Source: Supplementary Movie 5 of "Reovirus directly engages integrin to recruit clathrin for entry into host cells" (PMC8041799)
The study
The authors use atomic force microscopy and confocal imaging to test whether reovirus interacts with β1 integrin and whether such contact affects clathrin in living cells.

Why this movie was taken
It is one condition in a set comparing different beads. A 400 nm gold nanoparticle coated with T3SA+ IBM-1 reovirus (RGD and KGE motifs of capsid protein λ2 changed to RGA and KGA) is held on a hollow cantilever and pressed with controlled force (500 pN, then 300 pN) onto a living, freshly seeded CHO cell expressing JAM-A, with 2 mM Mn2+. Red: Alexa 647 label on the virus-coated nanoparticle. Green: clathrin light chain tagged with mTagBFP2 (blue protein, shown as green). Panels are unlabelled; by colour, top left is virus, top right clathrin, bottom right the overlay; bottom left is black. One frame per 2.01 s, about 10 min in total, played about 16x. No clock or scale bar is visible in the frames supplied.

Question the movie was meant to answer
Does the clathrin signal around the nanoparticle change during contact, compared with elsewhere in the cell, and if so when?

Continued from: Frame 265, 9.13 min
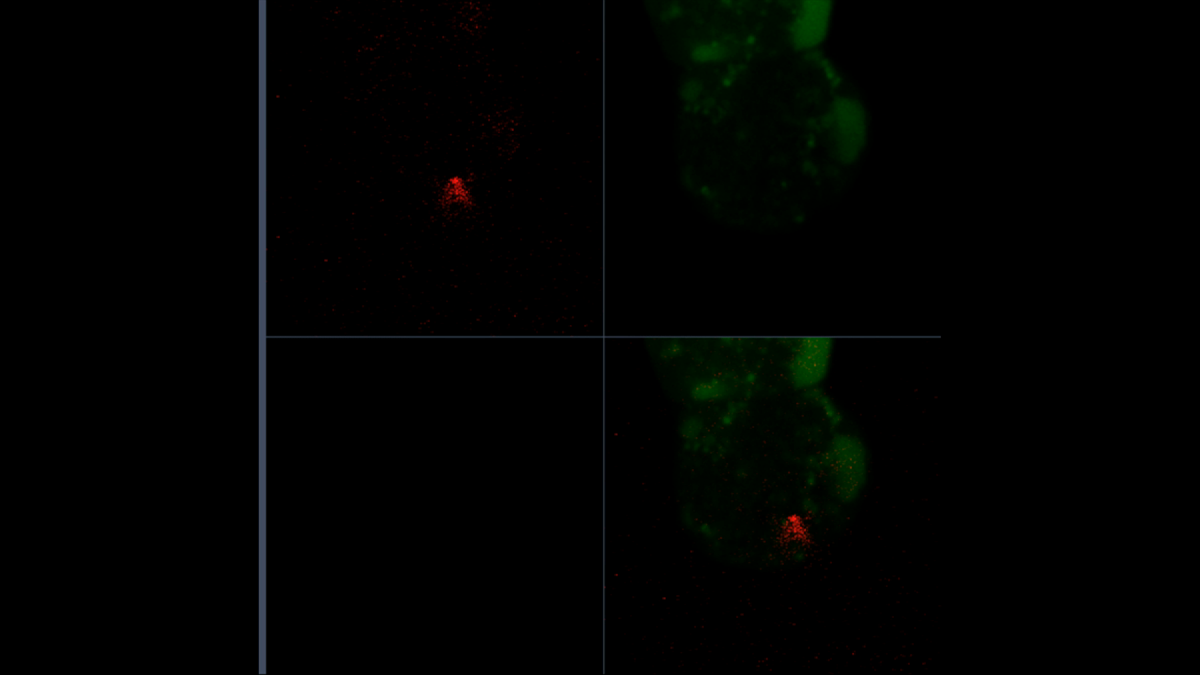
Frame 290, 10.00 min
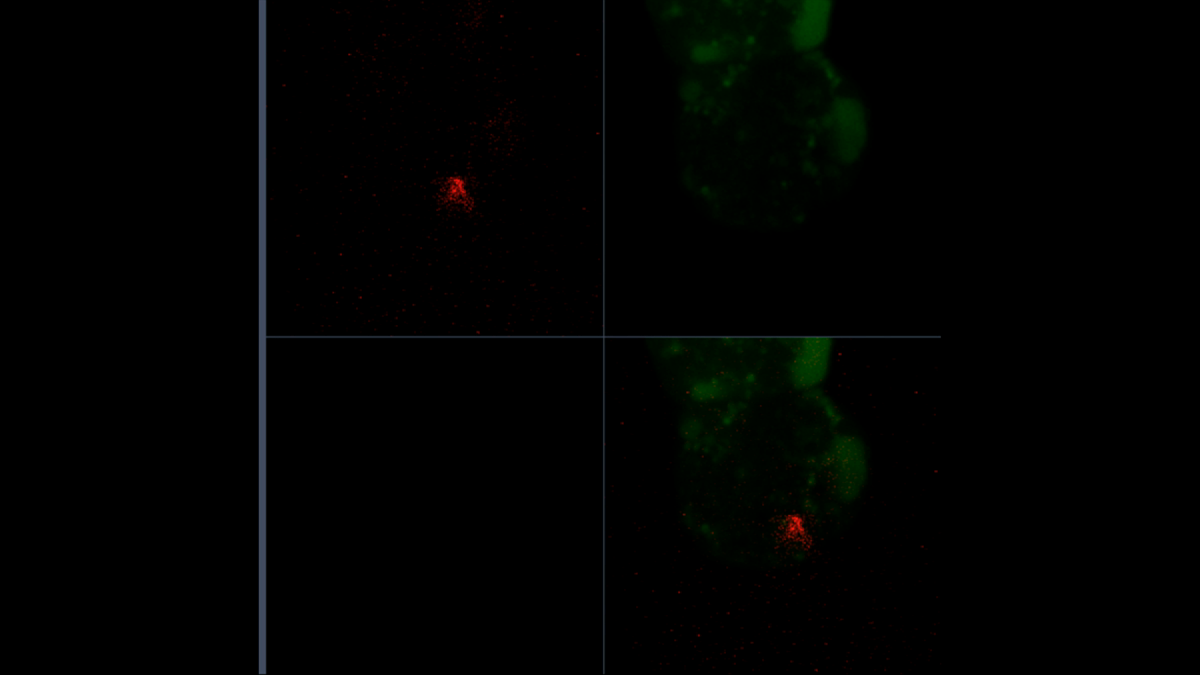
The cell ends the ten-minute watch with no visible clathrin coat at the virus-coated bead. The bead-side punctum stays a small, faint dot within the edge of the virus label, the margin and many distant puncta keep their places, and the cell outline holds still. Clathrin signal is still falling, to about a tenth of its starting level both under the bead and in the cytoplasm. A strong late response should nevertheless have stood out, because the signal under the bead remains level with its surroundings, whereas a coat like that at this study's unmutated-virus bead would raise it severalfold.

The quiet site also bears on mechanics. In other cells, membrane bent inward over nanoscale structures gathers clathrin mainly where the bend is tighter than about 300 nm across (PMC12043246). A pressed 400 nm bead is gentler than that, so if contact was firm, indentation plus σ1 attachment did not visibly start a coat. Without λ2's integrin motifs, the cell probably lacks the receptor-tail signal that concentrates adaptors. The clathrin gathered at the unmutated bead supports that inference, although it is one cell against one, and poor contact or an out-of-plane coat remains possible.

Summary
The cell builds clathrin coats where adaptors gather on the inner membrane face, usually through receptor tails. Reovirus σ1 binds sialic acid and JAM-A; λ2's RGD and KGE motifs are thought to engage β1 integrin, but here they are mutated. Mn2+ should activate integrins without restoring that ligand.

At 0 min the virus-coated bead lay over cytoplasm of ordinary clathrin content, with one punctum at one edge of its label and a diffuse rounded body at the other. The body vanished within one 2 s frame at 0.90 min, probably a compartment leaving the imaged plane. The cell built no visible patch or ring at the bead by 1.56 min, by 4.01 min (beyond most coated-pit lifetimes known from other cells) or by 10 min. Clathrin signal fell throughout the cell, to about 54% in the cytoplasm at 1.56 min, 30% at 4.01 min and 10% at 10 min, probably by bleaching of the tag. The upper end of the flank mass bulged to a peak near 1.5 min, kept most of the bulge at 2.73 min and drew back over the following minutes, with no visible link to the bead. The cell probably lacked a strong adaptor-recruiting signal at the bead, although loose contact would look the same.

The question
No clathrin increase appears around the nanoparticle at any time, so there is no onset to report. Clathrin there falls as it does elsewhere: the signal under the bead stays within about 11% of the level in the surrounding cytoplasm throughout, while the virus label persists. In the same study's movie of an unmutated-virus bead, the same comparison climbs from 1.3 to about 2.3 times nearby cytoplasm within 1.6 min and to about 4 times later, so a response of that size would have been seen here.

The movie answers the question for strong, lasting recruitment, which did not occur. It cannot exclude brief, very small or out-of-plane coats. No frame marks contact and no force trace confirms it. The unmutated bead supports blaming the λ2 mutations, and the dye-coated bead without virus also shows no rise, but each is a single cell.

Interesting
1. About two thirds of the puncta seen at the start still have a counterpart in place at ten minutes, far longer than coated pits last. They could be clathrin plaques at adhesions or coats on tethered endosomes; plaques form on the adherent face (PMC2731173), so a plane near the bead favours endosomes. I am confident of the persistence, not the identity. TIRF imaging with AP-2, integrin β5 and endosome markers, plus FRAP, would separate them.

2. The neighbouring lobe keeps its clathrin signal better: its cytoplasm ends at about 18% of the start against 10% in the bead-bearing part, with the clearest change in fading at the constriction. The large masses follow their own side, so the rounded mass beside the constriction fades more than the one across from it. Two separate cells with unshared clathrin pools would explain this, but uneven illumination or depth could too. Confidence is moderate that the fading differs and low on the cause; FRAP across the constriction and a membrane dye would test it.

3. The virus label keeps its core brightness and its place relative to the cell, and broadens only slightly, by about 7% across. It looks denser late in the overlay mainly because the clathrin beneath it has faded. The slight broadening could be the bead settling or a small focus drift. Confidence is low; z-stacks with a membrane dye and the cantilever's height record would test this.

